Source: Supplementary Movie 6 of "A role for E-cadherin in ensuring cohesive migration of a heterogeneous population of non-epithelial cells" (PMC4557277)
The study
The authors study how the mixed cell population of the posterior midgut migrates in living Drosophila embryos. It includes epithelial cells (PMECs) and mesenchymal interstitial cell precursors (ICPs). They alter E-cadherin, or proteins that may control it, and track nuclei in 3D.

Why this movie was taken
It is an example of the movies used for tracking. The embryo expresses DE-cad ex, a dominant-negative E-cadherin, in all midgut cells (driver 48Y-Gal4). StingerGFP (shown in grey) labels midgut nuclei; membranes are not labelled. In the analysis, nuclei under 3.5 µm across were counted as PMECs and those over 5.5 µm as ICPs. Single panel, two-photon microscopy, projection of 2 z-slices of 1.5 µm, one frame every 2 min, starting at the initiation of germband retraction. The file has 11 frames, so about 20 min if none were left out. No clock or scale bar is visible; embryo orientation is not stated.

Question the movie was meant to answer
How do the smaller and larger midgut nuclei move, in speed, direction and relative to each other, when E-cadherin function is disturbed in midgut cells?

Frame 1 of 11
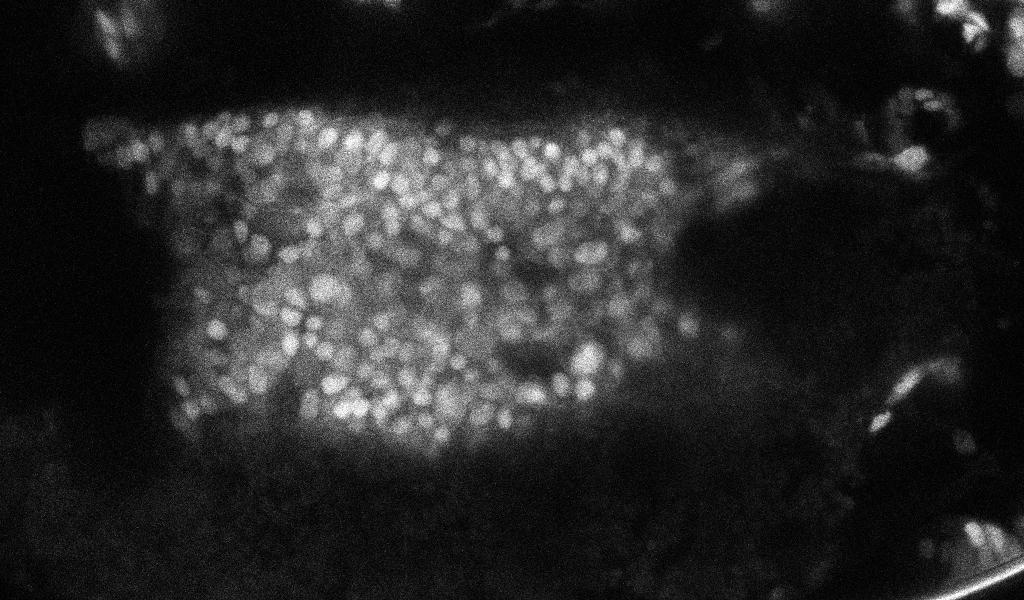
The posterior midgut is a mixed migrating collective. In normal embryos, as known from other work, it becomes mesenchymal after internalising and moves along the visceral mesoderm. The PMECs contact that substrate and regain epithelial character, while mesenchymal ICPs and a third type, the adult midgut precursors, ride on their inner side and may be carried along by them (PMC9281564). E-cadherin has to hold these cells together yet let contacts remodel. Here 48Y-Gal4 drives DE-cad ex throughout the midgut, probably competing with endogenous E-cadherin for adhesion without linking properly to the cortex. The experiment asks whether the PMECs and ICPs still move together, and at what speed and in which direction.

At the onset of germband retraction, the midgut cells still form one coherent mass. Small nuclei, probably PMECs, crowd along both flanks, whereas larger, more widely spaced nuclei, likely ICPs, lie mostly between them, so the expected broad layering seems present despite DE-cad ex. The sorting is not strict: small nuclei also occur inside, where they could be PMECs or adult precursors, and some large ones sit near a flank. The unlabelled notch at one end is probably yolk, which fills the same hollow in the companion wild-type actin movie, with an arm of midgut on either side. A few nuclei just beyond it could be loosely attached cells or part of such an arm outside this thin slab. Without membranes, neither weakened adhesion nor the direction of migration can be read from this frame.

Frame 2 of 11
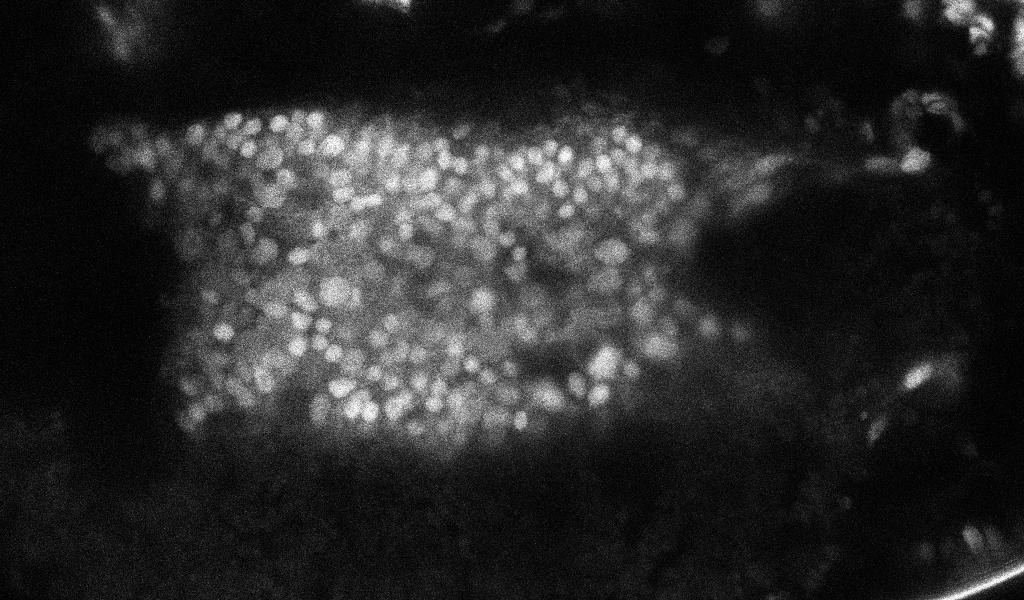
The midgut mass is now advancing toward its notched end while stretching along that axis. Nuclei near the notch shift about two to three times as far as those at the opposite end over this one interval, so the leading part is outpacing the rear. That fits cells at the front pulling forward faster than those behind can follow, but germband retraction could also carry or strain the whole tissue, and nuclei alone do not separate the two. Surrounding labelled cells beyond the notch move less, so a simple shift of the whole embryo is unlikely to explain all of it.

Large nuclei, likely ICPs, and nearby small ones, probably PMECs, move in the same direction by similar amounts and mostly keep their neighbours. Despite DE-cad ex, the two populations thus remain mechanically coupled or share the same drive. The outlying nucleus just beyond the notch keeps pace, which argues against it being left behind as a detached cell.

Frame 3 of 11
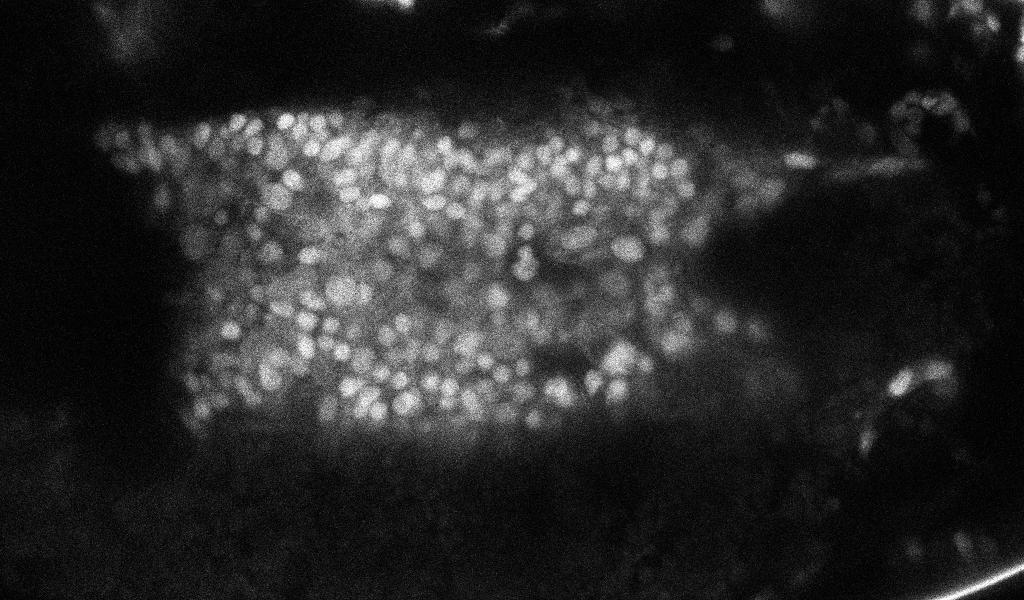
The midgut collective keeps advancing toward its notched end, but more slowly than in the first interval: a typical nucleus covers about half a small-nucleus width instead of about three-quarters. The stretch along the axis continues. Nuclei in the leading half travel somewhat less than one small-nucleus width, about twice as far as many near the rear, so the spacing between front and back keeps growing, probably because leading cells pull or are carried forward faster than rear cells follow.

Large nuclei in the interior, likely ICPs, advance about as far as the small nuclei nearest them in the lower flank and interior. In the opposite flank, small nuclei midway along, probably PMECs, lag: they cover only about half to two-thirds of the interior distance at the same level, while those nearer the front almost keep up. Position along and across the tissue thus seems to matter at least as much as cell type; local drag on that flank or uneven tissue strain could both produce such a lag. Recognisable clusters stay together near the lower front, where a dark gap moves along with its neighbours instead of opening into a tear. DE-cad ex has not visibly broken up the mass. Nuclei that newly sharpen in the interior probably moved into this thin slab.

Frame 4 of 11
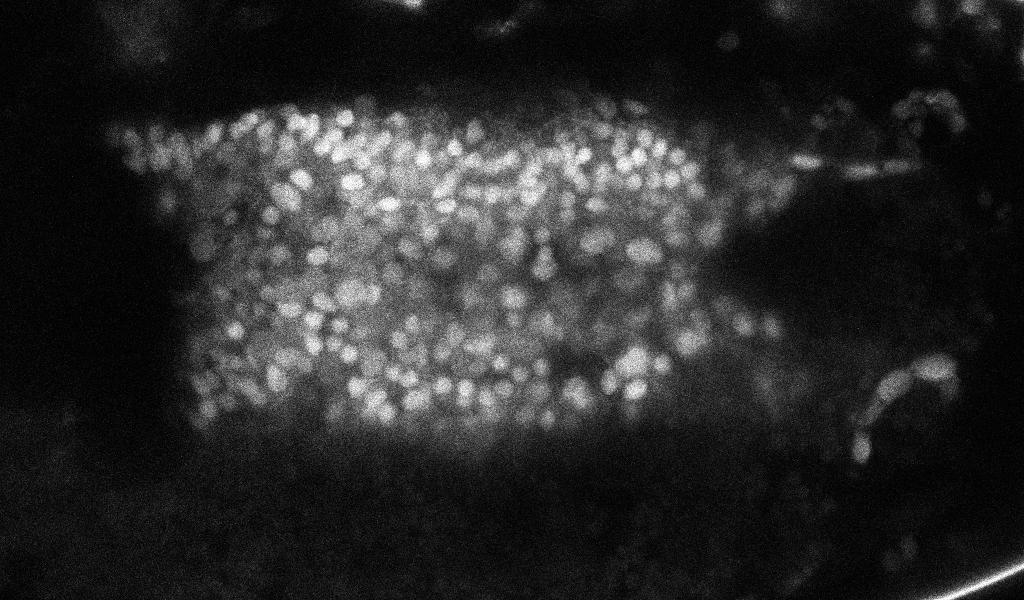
The midgut collective is still advancing and picks up speed again, and its layers now slide past each other at the front. Among leading cells, large interior nuclei, likely ICPs, move about one and a half times as far as the small nuclei, probably PMECs, packed along the upper flank. Small nuclei of the opposite flank nearly match the ICPs, so cell type alone does not explain the difference; more drag or weaker traction against the substrate on one side, or uneven strain from germband retraction, could.

The upper flank moves almost as a block, with similar steps from rear to front, and its leading group keeps its internal arrangement, which suggests its cells still hold together despite DE-cad ex. Stretching is therefore confined to the interior and lower flank in this interval, where rear cells move less than half as far as leading ones. Nuclei just beyond the notch keep pace. Labelled cells farther ahead move less, or slightly back toward the midgut, arguing against whole-embryo drift.

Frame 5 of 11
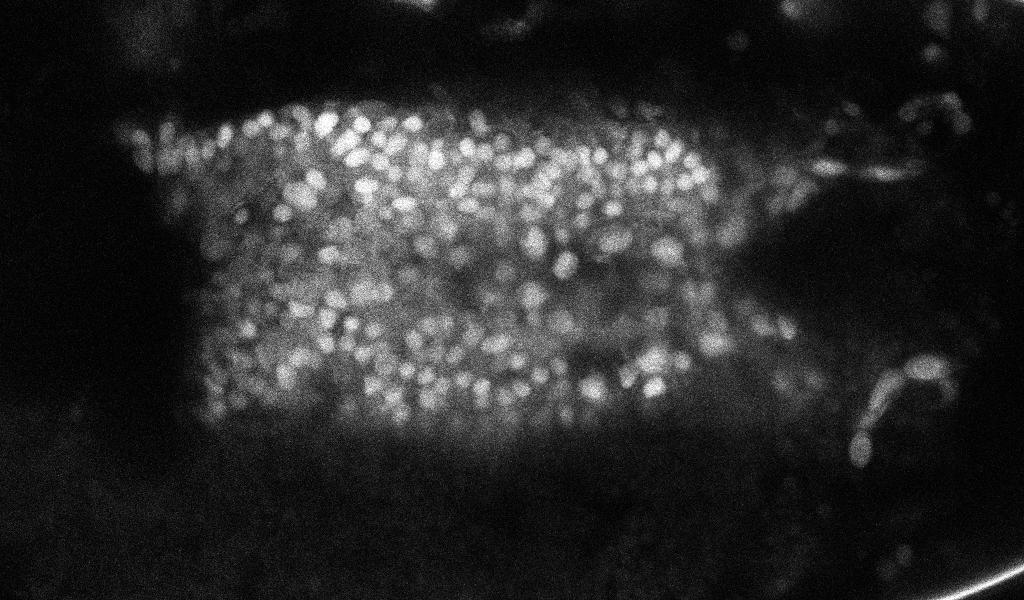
The midgut collective keeps advancing and lengthening, now faster than before, and shear continues inside it. The foremost large interior nuclei, likely ICPs, travel up to about one and a half small-nucleus widths, nearly twice as far as many rear nuclei. Two leading ICPs draw slightly apart because the front one goes farther.

Along the front of the upper flank, small nuclei, probably PMECs, cover only about three-quarters of the leading interior distance, fairly evenly across the thickness of the band. Speed then rises over a narrow zone where the band meets the large interior nuclei. The flank thus behaves more like a coherent layer sliding against the core than a sheet slowed only at its outer surface; drag on the layer as a whole or tissue strain could do this. Small nuclei lying among the ICPs keep up with them, and lower-flank nuclei come close to ICP speed, so position again matters more than nuclear size. Clusters near the front still travel together despite DE-cad ex, and the gap among them shows no clear tearing.

Ahead, an elongated labelled cell on the upper side moves along with the midgut, whereas the lower chain stays put or slips slightly back toward it. Part of the upper movement may therefore be shared with surrounding tissue during germband retraction.

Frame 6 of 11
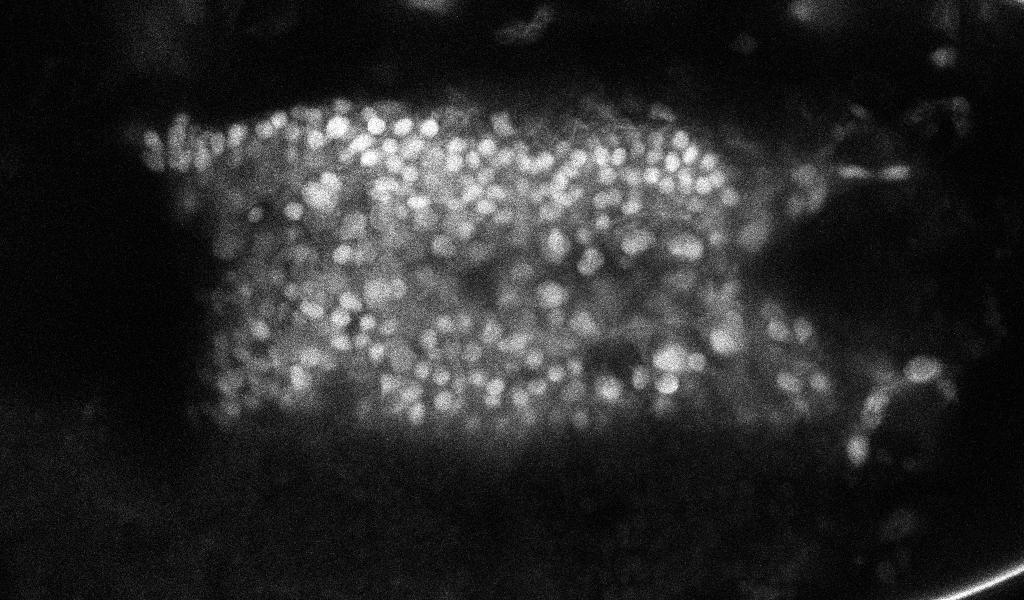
The midgut collective keeps advancing, but its interior now clearly outpaces both flanks. Several large front-half nuclei, likely ICPs, travel about a fifth to a half farther than the small nuclei, probably PMECs, at the upper front. Many lower-front nuclei move less still, so the earlier near-match between lower flank and ICPs no longer holds. Slower edges and a faster core fit drag where outer cells meet the substrate, or stronger drive inside; germband strain remains possible.

Stretching is no longer uniform. Rear nuclei still lag, but the foremost interior ICP no longer draws away from the one behind it, and in the lower front the following nuclei close in on those ahead. Leading cells there may be meeting resistance, though movement in depth could contribute.

The upper-front PMEC group keeps its arrangement, and the dark gap still travels without obvious tearing, so DE-cad ex permits sliding without visible dispersal. The lower chain ahead remains nearly still, arguing against whole-embryo drift.

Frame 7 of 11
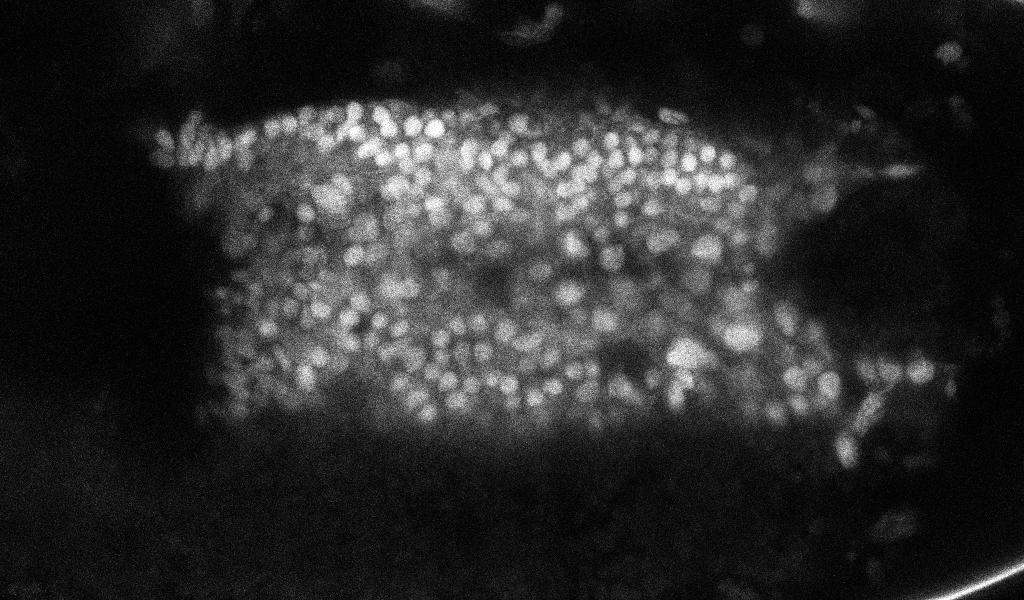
The midgut collective is still advancing, but its lower front now seems to be bunching up rather than stretching. The few nuclei beyond the notch on that side, which had been keeping close to the pace of the front, now move only about half as far as the large nuclei, likely ICPs, behind them, so the main mass is closing on them. The labelled chain ahead does not give way: its upper cell barely shifts, while its lower end slips back toward the midgut by a good part of a small-nucleus width. Leading cells may therefore be meeting resistance, though slower traction would look similar.

The interior core remains fastest. One large nucleus there closes slightly on the foremost, while those behind it fall back, so lengthening now lies farther to the rear. Upper-front small nuclei, probably PMECs, move roughly three-quarters to four-fifths as far as the fastest ICPs but keep their arrangement, and small nuclei inside the core move about as far as their large neighbours. This shear without dispersal suggests that enough cohesion persists despite DE-cad ex. A paired lower-front nucleus is more likely a neighbour moving into the slab than a division.

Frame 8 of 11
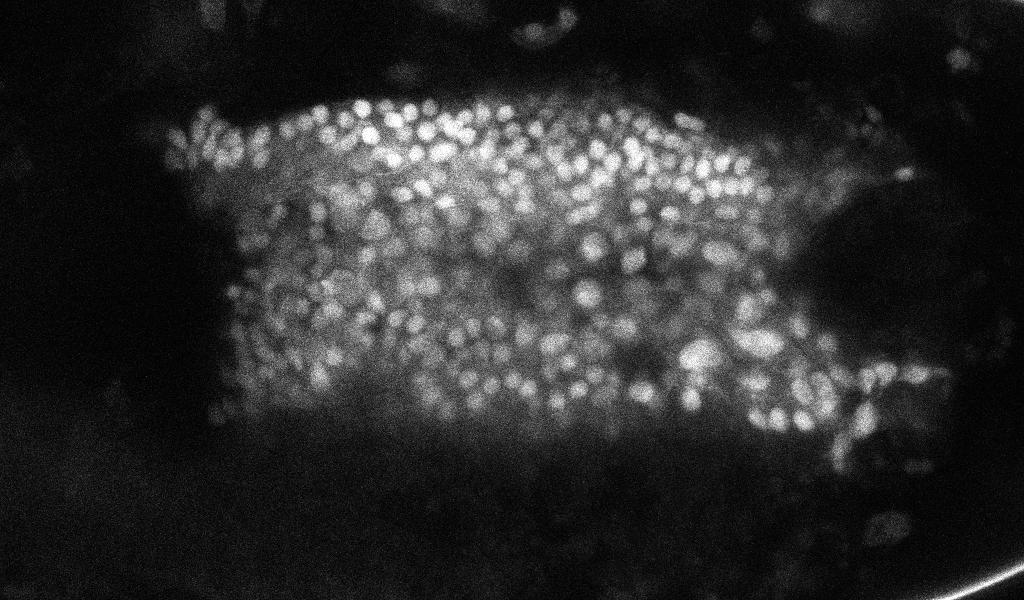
The midgut collective is still advancing, but compression now reaches well into its front half. Mid-interior large nuclei, likely ICPs, and middle lower-flank small nuclei, probably PMECs, now move fastest. The two large bright nuclei near the lower front cover only about two-thirds to four-fifths of that distance, so followers close on them and the space around the dark gap shortens. Rear nuclei now nearly match the slowed leaders, so end-to-end stretching has largely paused.

At the lower front, midgut nuclei now abut the labelled chain, which shifts slightly back toward them; resistance there is plausible, although new nuclei entering the slab add to the crowding. Upper-front PMECs keep their arrangement and move about as far as the elongated cell just outside them, so their advance may be partly carried by surrounding tissue. With the embryo's edge fixed, this is not stage drift. DE-cad ex still allows neighbours to slide and bunch without visible scattering.

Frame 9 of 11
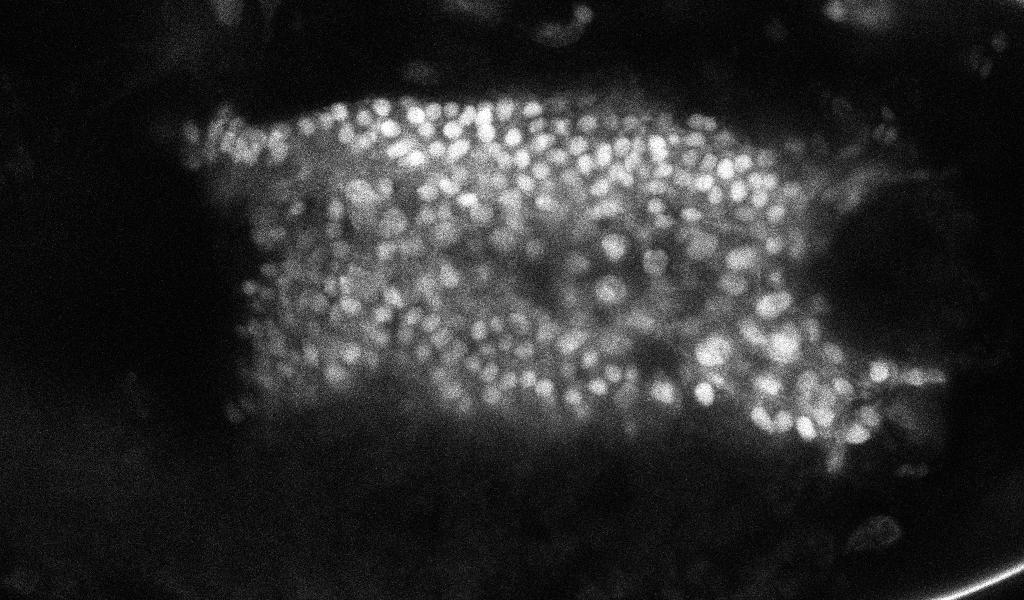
The midgut collective surges forward in its largest step so far, almost as a unit. A typical nucleus covers about one and a quarter small-nucleus widths, roughly a quarter more than in the previous interval. The gain comes mainly from the upper flank and the rear, which catch up with a core that was already fast. Upper-front small nuclei, probably PMECs, cover about the same distance as the large interior nuclei, likely ICPs, and the rear nuclei are only slightly slower. The earlier internal shear is therefore mostly gone except at the lower front. Despite DE-cad ex, the two populations can match speeds, so the earlier ICP lead looks more like a local, temporary effect than a fixed cell-type difference. A step shared this widely could come from germband retraction carrying the whole tissue as much as from the cells' own traction.

The lower front remains the exception. Its leading edge trio of nuclei barely advances and the large bright nucleus behind covers about two-thirds of core distance, so followers keep compressing this region. Blockage by tissue ahead is plausible: the near end of the labelled chain slips farther toward the midgut.

Upper-front PMECs now outrun the elongated cell just outside them, weakening the idea that surrounding tissue simply carries them. An elongated bright nucleus seems to resolve into two closely placed ones, probably previously overlapping, which could mislead size-based classification.

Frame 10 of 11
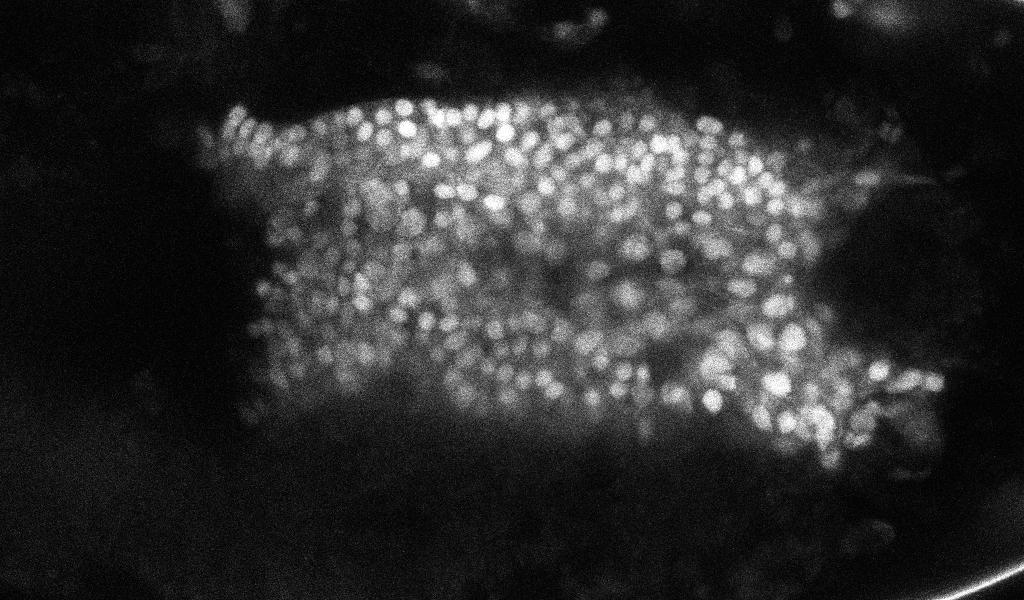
The midgut collective is still advancing, but its leading rim has slowed across most of its width, so the front is being compressed from behind. The mid-interior large nuclei, likely ICPs, and the small nuclei, probably PMECs, midway along the upper flank now move fastest. Upper-front PMECs cover only about two-thirds of that distance, the outermost pair less still, and the foremost larger nuclei beside the notch about a third to a half. The near-uniform motion of the previous interval was thus brief, and crowding is no longer confined to the lower front. Large and small nuclei near the leading rim slow together, so this too follows position rather than cell type.

At the lower front, two of the leading small nuclei hardly move and the chain ahead stays put, which fits resistance from tissue there; weaker traction at the front would look similar. Upper-front PMECs drift slightly inward but largely keep their arrangement, and the dark gap shortens rather than tears, so DE-cad ex still permits crowding without scattering. A large nucleus beside the gap now appears as two, more likely through movement in depth than division, since no mitotic figure preceded it.

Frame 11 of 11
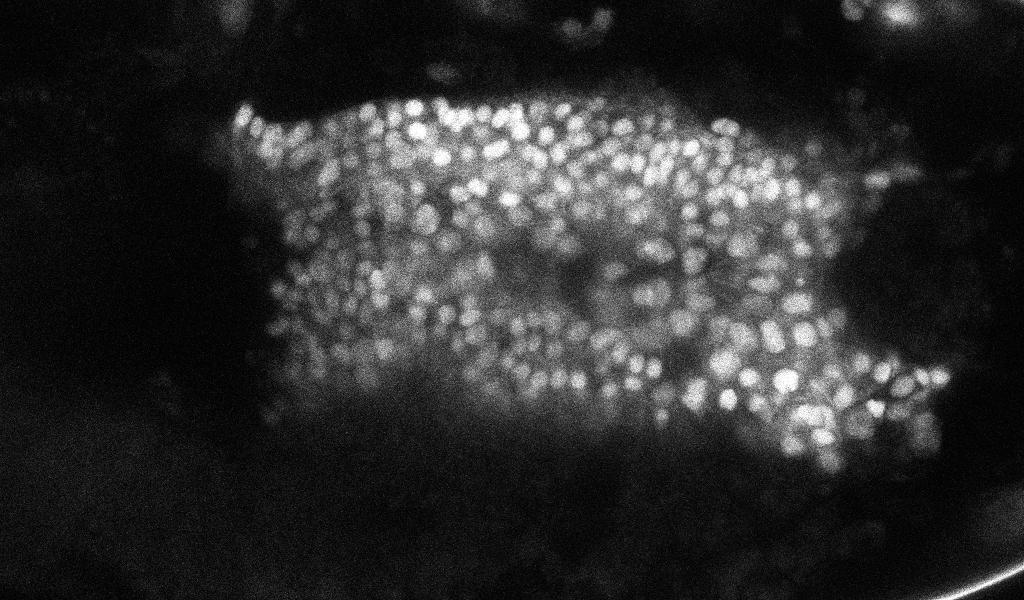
The midgut collective is still advancing, and its core is again the fastest part. Large interior nuclei, likely ICPs, travel about nine-tenths of a large-nucleus width. Upper-front small nuclei, probably PMECs, cover about two-thirds to four-fifths of that, and the far-rear upper flank only about half, so that flank is stretching again. The opposite flank does the reverse: its rear nuclei move almost as far as the core while its front nuclei cover barely more than half, so cells there pile up along its length. Several large nuclei beside the upper notch regain nearly core speed, so the previous slowdown across most of the rim was brief; only the lower-front slowdown persists.

There, bright large nuclei move about a third to two-thirds of core distance and the leading small nuclei hardly advance, which still fits local resistance or weak traction. Nuclei of the lower flank also drift slightly inward, so the mass may be narrowing as it advances, though tissue strain could do this.

Across the movie, the DE-cad ex collective advances, shears and bunches without visible scattering. ICPs often lead the upper flank, but in most intervals small nuclei lying among them move nearly as far, so position matters at least as much as type. Whether DE-cad ex slows or loosens them needs quantified control tracks.

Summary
The posterior midgut migrates as a layered collective: PMECs, which in normal embryos contact the visceral mesoderm, surround interior ICPs (and adult precursors; PMC9281564), and adhesion must hold cells together while letting them slide. Here DE-cad ex, probably competing with endogenous E-cadherin, is expressed throughout. Over about 20 min (if no frames were omitted), the mass advances throughout toward its notched, probably yolk-filled end and becomes about a tenth longer. From 0 to 8 min front nuclei outpace the rear, mainly in the core and lower flank, so the tissue stretches. From 4 to 10 min the interior slides past the upper flank, fitting drag on that layer or stronger drive inside. From about 8–10 min the lower front slows as it nears a labelled chain, which creeps back toward it, and followers bunch behind. After a slow second interval the collective speeds up, peaking at 14–16 min when most regions move alike; the core leads again by 20 min. No visible scattering or tearing occurs. Germband retraction may contribute to all of this, and nuclei alone cannot separate it from active migration.

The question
Partly answered. Both nuclear classes move in the same direction throughout. Large nuclei, likely ICPs, lead upper-front small nuclei, probably PMECs, by up to about one and a half times (frames 4–8 and 11), but not in frame 9. Small nuclei within the core usually move nearly as far as their large neighbours, and large lower-front nuclei are slow from about frame 6, so position explains much of the difference. Taking scale from the size cut-offs, I estimate about 1.7 µm/min for a typical nucleus and 2.3–2.6 for the fastest. The companion wild-type example also stretches front to rear and is not faster in nuclear widths per frame; the shgG315 example shows stronger flank–core shear. These are single embryos in thin, possibly different planes, so they cannot show what DE-cad ex changes without 3D tracks and correction for tissue movement.

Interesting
First, the lower front slows and gains large nuclei as it meets the labelled chain (frames 8–11). That tissue could be a barrier or an attachment site. The crowding is clear; its cause is uncertain, since cells also enter the slab, and similar labelled cells lie ahead of the midgut in the wild-type and shgG315 movies, so it need not be a DE-cad ex effect. Ablating the chain, or a lineage marker, would test this.

Second, more upper-flank small nuclei become visible (frames 5–9), yet their spacing and regularity hardly change. Cells moving into the slab explain this more simply than early epithelialisation. Membrane and polarity markers in full stacks, with controls, would decide.

Third, a nucleus-poor zone in the core is already present by frames 4–6 and enlarges again by frames 9–11. It could be lumen-like space, large cytoplasm or unlabelled material. Rounded unlabelled spaces also occur within the wild-type midgut in the actin movie, so it is not clearly abnormal. Confidence is low in a thin projection. Membrane labelling and an extracellular dye would separate these possibilities.

